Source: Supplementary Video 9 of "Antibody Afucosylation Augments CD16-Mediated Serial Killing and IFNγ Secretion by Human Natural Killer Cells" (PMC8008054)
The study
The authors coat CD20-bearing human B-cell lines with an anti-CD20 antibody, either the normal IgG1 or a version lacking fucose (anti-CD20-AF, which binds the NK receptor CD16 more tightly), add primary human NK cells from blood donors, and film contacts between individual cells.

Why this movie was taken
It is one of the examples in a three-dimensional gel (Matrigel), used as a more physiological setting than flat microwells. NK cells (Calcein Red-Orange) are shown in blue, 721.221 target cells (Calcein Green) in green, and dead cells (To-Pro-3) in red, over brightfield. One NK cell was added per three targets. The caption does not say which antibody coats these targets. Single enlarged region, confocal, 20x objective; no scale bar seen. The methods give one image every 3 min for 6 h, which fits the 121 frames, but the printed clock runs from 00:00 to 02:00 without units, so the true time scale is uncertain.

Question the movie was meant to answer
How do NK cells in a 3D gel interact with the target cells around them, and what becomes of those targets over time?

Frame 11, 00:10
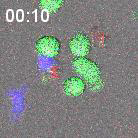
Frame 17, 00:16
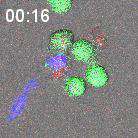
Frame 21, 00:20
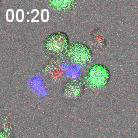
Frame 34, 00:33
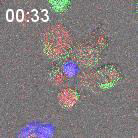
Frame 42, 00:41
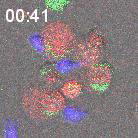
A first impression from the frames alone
Hits are staggered, but all four membranes fail almost together. Seen: Calcein Green falls at about 00:13-00:14 (first victim), 00:20 (lowest), 00:23-00:27 (upper) and 00:28-00:29 (middle). All four To-Pro-3 rises reach halfway within about 00:31-00:37. The lag from leak to lysis therefore shrinks from about 18 clock units to 9-11. Established: serial NK killing and delayed rupture after granzyme delivery are known, but the lag is not expected to shorten so that deaths coincide. Inference: the first hit may have been weak and partly repaired, then finished later. Alternatively, later hits were stronger, or something shared tipped damaged cells over together, such as contents released by the first lysed cell, perforin trapped in the gel, or local ion or pH change. A shift in focus around 00:30-00:33 could sharpen the apparent synchrony, though the NK cell stays well defined.

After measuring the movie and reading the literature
Three of four deaths follow staggered hits
One killer cell damages three neighbouring target cells in turn and each is half-filled with death dye about 11 frames after its own damage, so in this clip most of the apparent shared moment of death comes from judging the dye before it had finished rising.

What could not be tested comes first. Cause cannot be tested here: there is no z-stack, caspase or calcium reporter, or repair blocker, and there are four cells in one cluster. Repetition in other movies came out mixed.

A natural killer cell in a gel touches four antibody-coated B cells in turn. The first reader saw green dye leak at different times but death dye arrive almost together.

The staggered leak is real in 4 of 4 cells: 25% of the green is gone at frames 16 (first victim A), 20 (D), 25 (B) and 29 (C). An untouched cell in view keeps its green and old debris keeps its red, though a distant red spot appears and local contrast falls near frame 30, so a local focus change is not excluded.

The shared moment of lysis does not hold. At frame 45, B and C are still reddening. Scaled to that unfinished level, half-rises fall at 31-36, as the reader found. Followed to frame 75 they are 32 (D), 33 (A), 37.5 (B) and 41 (C). In the three chain cells, green half-losses spread over 9 frames, red half-rises over 9, and lags are 11, 10.5 and 11. Thresholds from 15% to 60% give a red spread of 7-10 frames; at 15% the lags do shrink slightly, 3, 2, 1. For the chain this is the outcome the first reader named as a refutation.

One slow cell remains. A loses part of its green early, stalls, then loses the rest as its red climbs, 17 frames after the first loss, beside D. A weak, partly repaired hit could do this; T cells give reversible hits (PMC8410835), and shared multiple hits can give bursts of late killing in simulations (PMC7386628). But A already shows slight red from about 17-21.

Elsewhere, timed pairs or triplets show no compression in Video 6, mild compression in Video 8, and reversed order in Video 7; in Video 4 two neighbours redden close together. Killer identity is uncertain and samples are tiny, so a weak general tendency is neither shown nor excluded.

The source paper presents this clip as several targets killed 'within a particularly short time span' and plots widely scattered times to kill in Figures 2 and 3. Earlier video of the same cell pair found strictly sequential killing (PMC1828617).

Conclusion, for this clip only: ordinary serial killing with a similar leak-to-dye delay in 3 of 3 chain cells (about 33 min at 3 min per frame). The claimed convergence is mainly a normalisation artefact plus one coincidence.

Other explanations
1) Shared trigger (lysed-cell contents, trapped perforin, ion or pH change). For: A's second calcein step (about 27-34) overlaps D's red rise; Videos 7 and 8 show grouped deaths. Against: B and C redden 5-9 frames later. Untested: no blocker or separated-victim comparison. About 7%. 2) Later hits stronger or faster. For: A is slow, and Video 7's right target beats its earlier-hit neighbour. Against: lags D/B/C are equal; paper Figures 2E and 3D show no marked overall fall from first to second kill with the afucosylated antibody (read by eye). About 8%. 3) Local focus change sharpening the synchrony. For: distant red spot and fall in local contrast at about 30. Against: steady debris and top cell. About 10%. 4) For A alone: weak first hit, partly repaired. For: calcein stalls at about 55% then falls again; Video 7 left cell is similar. Against: slight red already from about 17-21. About 30%, compatible with the best explanation; untested, no repair or calcium reporter.

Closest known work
Nearest: PMC8008054 (source, opened) shows this very clip as close-in-time lysis of several targets; it does not compare leak with lysis. PMC1828617 (opened): human NK cells with 221 targets by video; 'we never observed any simultaneous killing of two or more targets by a single NK cell'. Same cell pair and agrees with staggered chain deaths; different dye, no leak-to-death lag. PMC8410835 (opened): T cell perforin hits that are reversible or additive, damage half-life about 57 min; a model for slow cell A, but several attackers and T cells. PMC7386628 (opened): simulations in which targets needing several T cell hits, shared among neighbours, give delayed 'burst' killing; a formal version of late grouped deaths, but T cells, over hours, no membrane dyes. Left as new: only the approximate 11-frame lag in 3 cells, which is a measurement and not a new phenomenon.

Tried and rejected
Logistic fits to frames 10-45: unstable for A and C because red had not plateaued. Plateau from frames 40-45: half-rises 31-35, reproduced the claim, rejected as truncated. Radii 6, 8 and 11, red-dominant pixel fraction and absolute thresholds: B and C follow A and D in nearly all; the exception is absolute red 15, where A and D still lead, and absolute 30, where chain lags are 10, 8, 9. Thresholds of 75-90% rejected because of overlap at about 50-54. Calcein bleed correction (+0.15 x green) taken from the untouched cell. Video 7 first victim not timed: its early track was unreliable.

